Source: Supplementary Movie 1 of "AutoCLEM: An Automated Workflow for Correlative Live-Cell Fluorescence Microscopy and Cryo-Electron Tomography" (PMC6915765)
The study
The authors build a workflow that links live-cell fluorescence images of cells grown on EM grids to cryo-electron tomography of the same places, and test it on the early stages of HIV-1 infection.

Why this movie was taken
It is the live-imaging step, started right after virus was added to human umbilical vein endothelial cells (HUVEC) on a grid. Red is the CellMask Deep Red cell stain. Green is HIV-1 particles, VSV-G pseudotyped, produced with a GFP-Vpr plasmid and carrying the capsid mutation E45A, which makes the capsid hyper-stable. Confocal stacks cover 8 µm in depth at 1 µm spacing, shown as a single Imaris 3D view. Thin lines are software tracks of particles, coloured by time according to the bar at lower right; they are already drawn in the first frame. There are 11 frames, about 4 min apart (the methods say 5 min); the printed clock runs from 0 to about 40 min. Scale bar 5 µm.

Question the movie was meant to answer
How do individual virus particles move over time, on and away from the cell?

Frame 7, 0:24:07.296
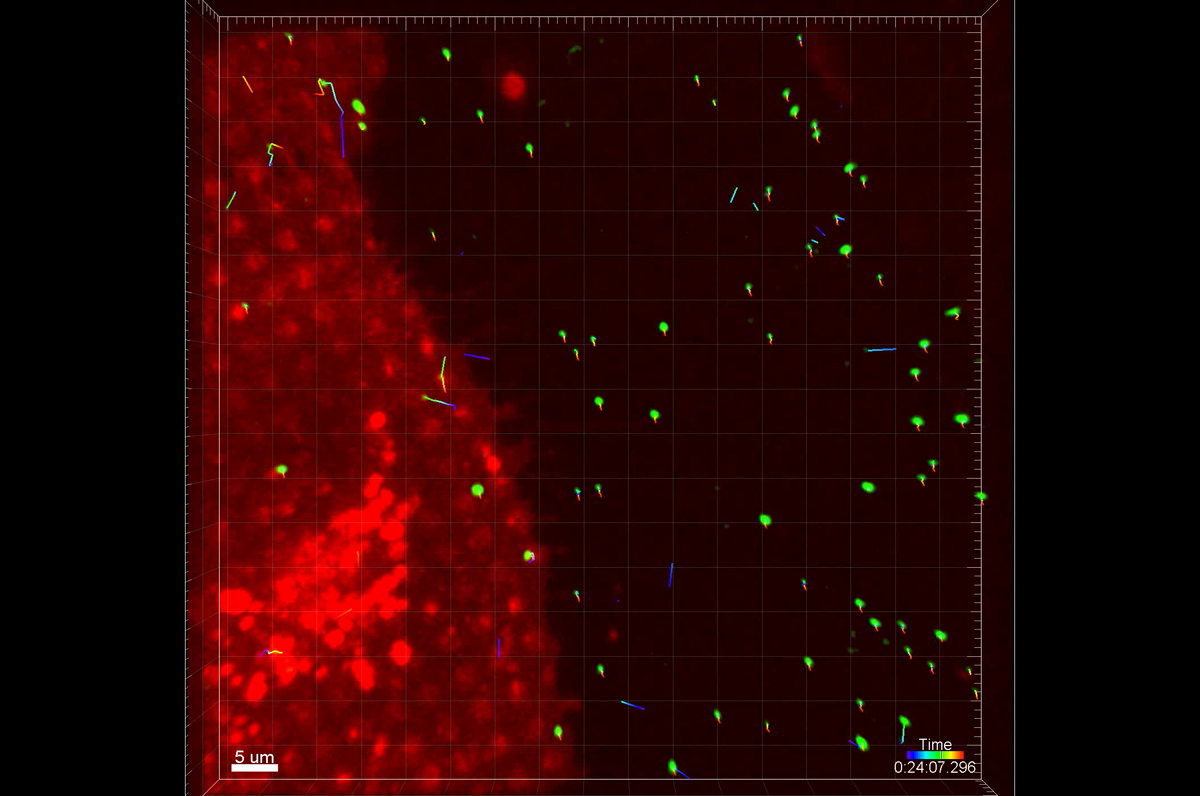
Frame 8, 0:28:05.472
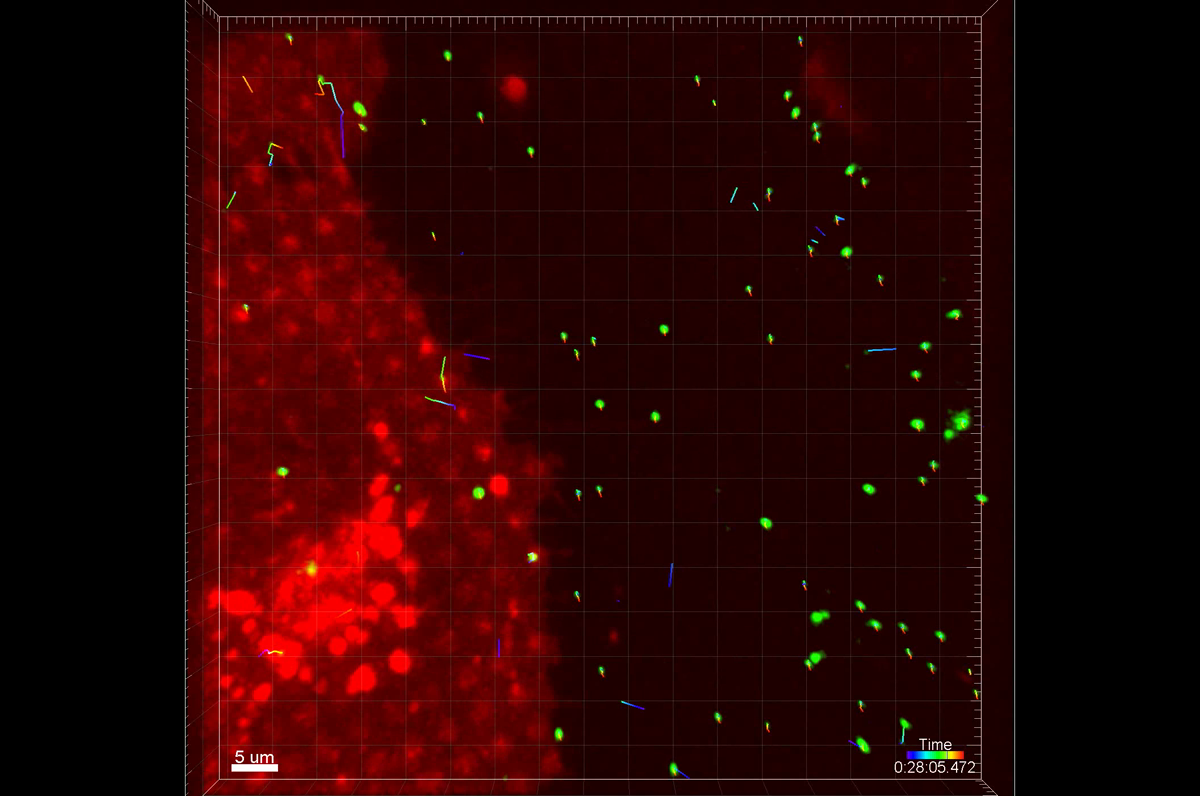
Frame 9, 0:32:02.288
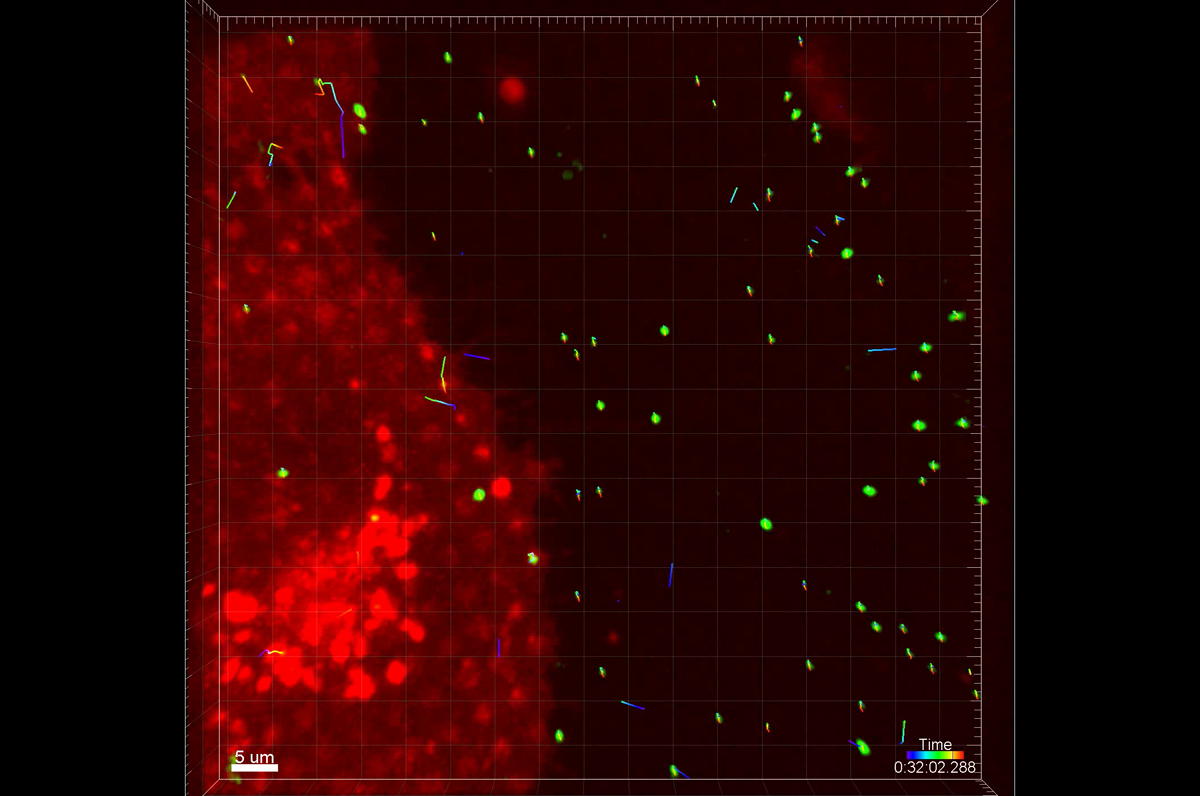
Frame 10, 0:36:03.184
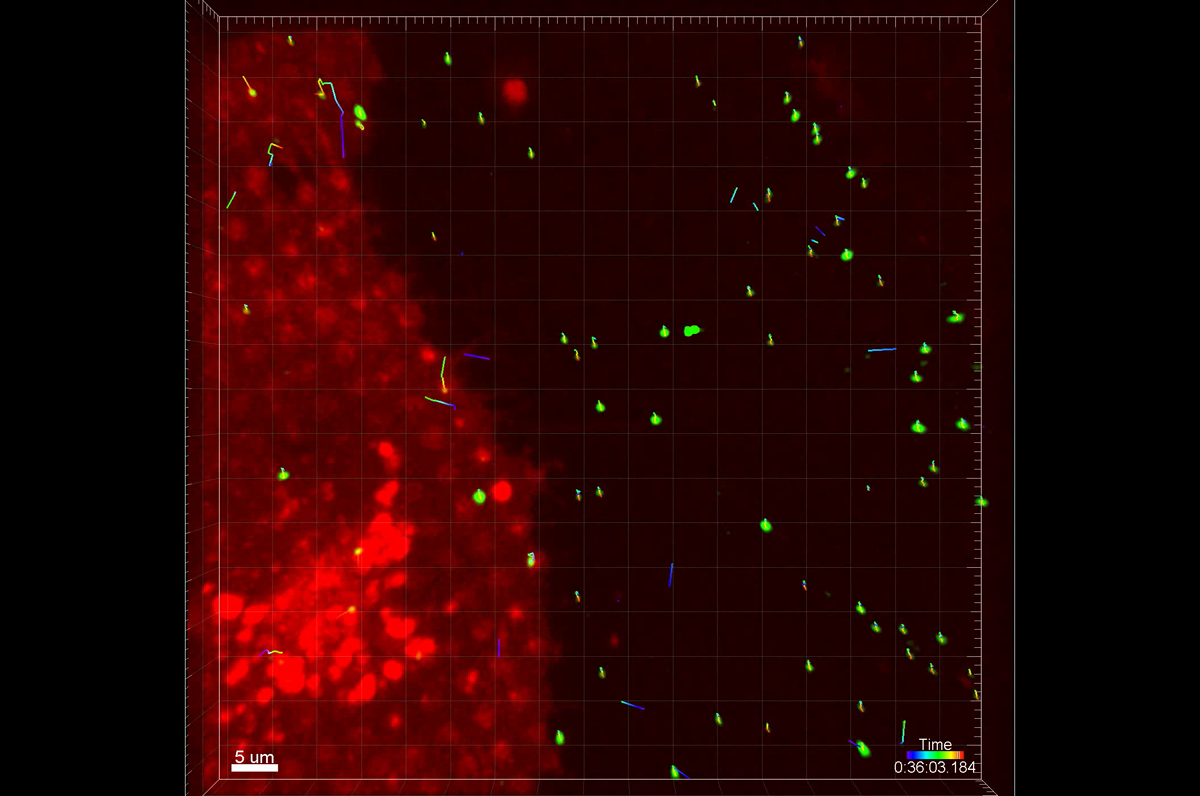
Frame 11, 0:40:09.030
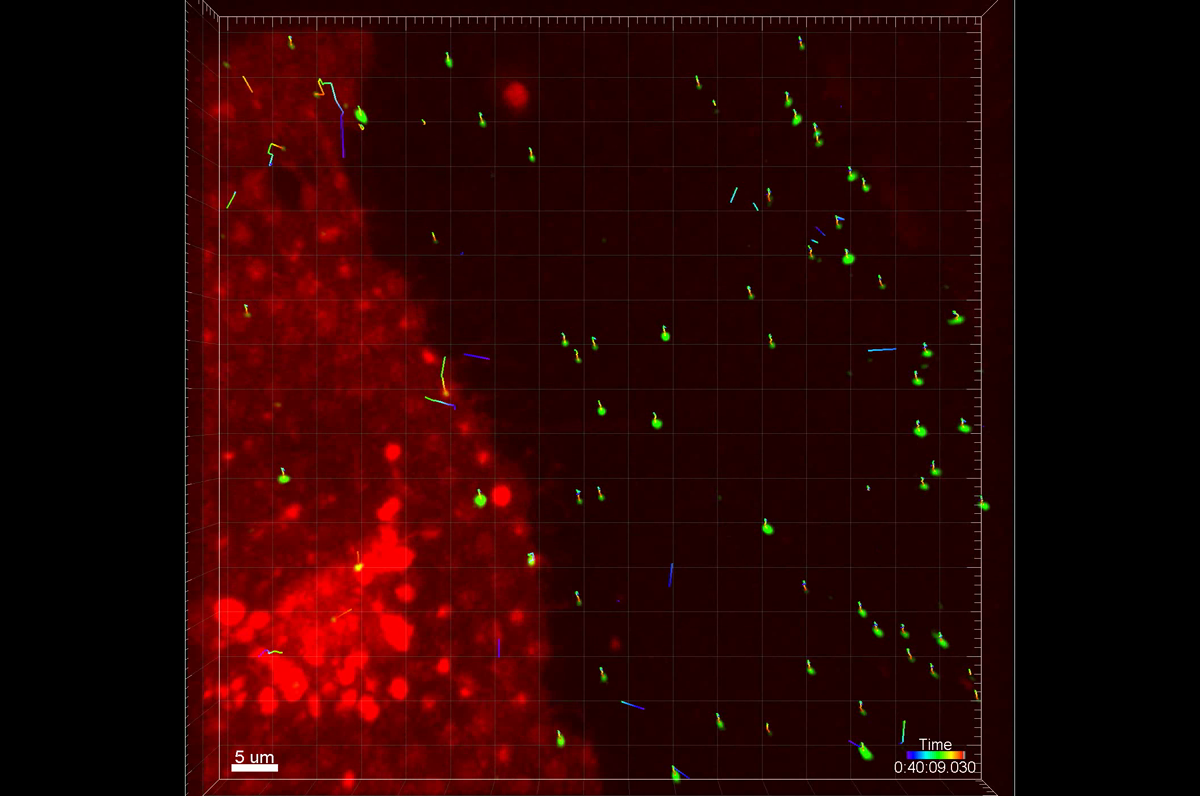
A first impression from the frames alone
A single GFP-Vpr spot steps inward along the organelle file and slows once among the organelles. Seen: one compact spot lies beside the file at 28 min, at the cluster's upper end at 32 min, and deeper at 36 and 40 min. Steps are about 4, 4 and under 2 µm, with the first two almost collinear. At 40 min the neighbouring CellMask mass shifts the same way. At most one such spot lies on this path in each frame. Inference: one virion may be carried in an endosome that slows on reaching the perinuclear pool. The net rate of about 1 µm/min is far below continuous motor runs, so it would need pauses or back-and-forth motion. Software joins only the last step, and the whole cluster also shifts about 1 µm, so unrelated virions or bulk flow remain possible.

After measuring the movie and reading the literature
Virus spot moves inward, then probably parks
In the last 12 minutes of one movie of one cell, what is probably one virus particle moves about 10 micrometres inward and then, over a single interval, only drifts along with the organelles beside it; with 4-minute gaps and no depth, nobody can be sure it is one particle, or that it is inside the cell.

The deciding tests (depth, endosome marker, faster sampling) cannot be run on this single projected view, and two available ones came out against the reading: brightness is not conserved, and the tracking software joined only 1 of 3 steps. What follows rests on 1 path in 1 cell.

The spots are real. Each of frames 8-11 has one compact green maximum on the path, where frames 5-7 have none. The steps are 4.1, 4.0 and 1.7 µm, the first two within about 10 degrees in direction. Red bleed-through is excluded.

The useful correction concerns the slowing. The support moves by about 1-2 px per interval, but the red mass beside the spot moves by about 5, 6 and 12 px. With this flow removed, the steps become about 3.8, 3.7 and 0.5 µm. "Slows once" becomes "moves, then stays with the mass", on 1 interval; the flow is uneven, since the top of the file hardly moved then.

Whether it is one particle is less certain. Green rises 2.6-fold; 0 of 41 outside particles do this. But the particle in the authors' Fig. 3D changes about 4-fold while being tracked, so brightness cannot decide. The software joined a step of about 4.2 µm for that particle, yet not frames 8-9 or 9-10 here; a depth jump could explain this (inference). Random placement gives the full chain in 0.07-0.19% of trials, and real positions with frames out of order in 30 of 4160, or 154 of 4160 with looser limits. The first link alone is not rare, 7-13%, and a cloud of virus crosses this region in frame 4. I put one particle at 55% for four frames, 75% for the last three.

The endosome reading is untested. In frame 8 the spot is beside, not on, a bright CellMask body, and later red is nearly saturated. Entry, depth, motor and organelle identity are inference.

The paper says generally that cell-overlapping particles move fast and follows a different one; this spot appears in Fig. 3B,C without comment. Figs 1, 2, 4, 5 and S2-S4 do not add to it. The nearest paper opened tracked fluorescent-Vpr virions, including VSV-G pseudotypes, and reports unfused viruses gathering near the nucleus; endosomes move inward in bursts and pauses, and dengue virions follow such a route. What remains new is one ordinary example.

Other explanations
1. Unrelated virions joined by eye (about 35% for at least one link, chiefly frame 8 to 9). For: brightness change, missing software links, 2-14 non-persistent detections in the cell area per frame, and a cloud of virus over this same region in frame 4, the only one of frames 1-7 with such a detection within 38 px of the path. Against: ordered direction; low chance rate for the whole chain.
2. A virion moving on, or settling onto, the upper cell surface (about 20% as the cause of the early steps; may overlap with 1). For: depth is hidden and the frame-8 spot is off the bright bodies. Against: the last step follows the organelle mass, though a surface above it could move too.
3. Bulk flow or stage drift. Rejected for the first two steps (3.7-3.8 µm remain), accepted for most of the last.
4. Red bleed-through or saturation. Rejected: green is 144-255 at the spot, about 30 at saturated red elsewhere.

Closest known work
Nearest, PMC4625717 (opened): single-virus tracking with fluorescent Vpr, including VSV-G pseudotypes with GFP-Vpr; reports unfused viruses clustering in the perinuclear area at later times within 45 min experiments, and suggests that long-lived Vpr puncta are mostly unfused, endosome-resident virions. Same kind of label, envelope and end point; differs in cell type, fusion marker and wild-type versus E45A capsid (inference for the capsid). Left as new: one example path in HUVEC beside CellMask-rich bodies, which is little.
PMC3167862 (opened): early endosomes move inward by dynein in fast bursts linked by rate changes or pauses; no virus.
PMC2592694 (opened): dengue virions tracked through Rab5 and Rab7 endosomes, with rapid movement to the perinuclear region; different virus, with markers.
PMC12175901 (not opened, abstract only): HIV-1 capsid binds dynein directly, an alternative for a capsid freed into the cytosol.

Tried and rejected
Stage drift: too small, about 1-2 px per interval. Red bleed-through: green at saturated red is far too low. Whole-cluster flow as the cause of all steps: leaves 3.8 and 3.7 µm unexplained. Link from the bright frame-8 spot at (311,569) to frame 9: about 8.8 µm and a flux fall from 18579 to 7590, less likely. Intensity as proof against identity: the paper's own tracked particle varies about 4-fold. Shuffled frames as a stricter chance test: chain still uncommon (0.7%), but 3.7% with looser limits. Movie 2 as a control: no virus channel.

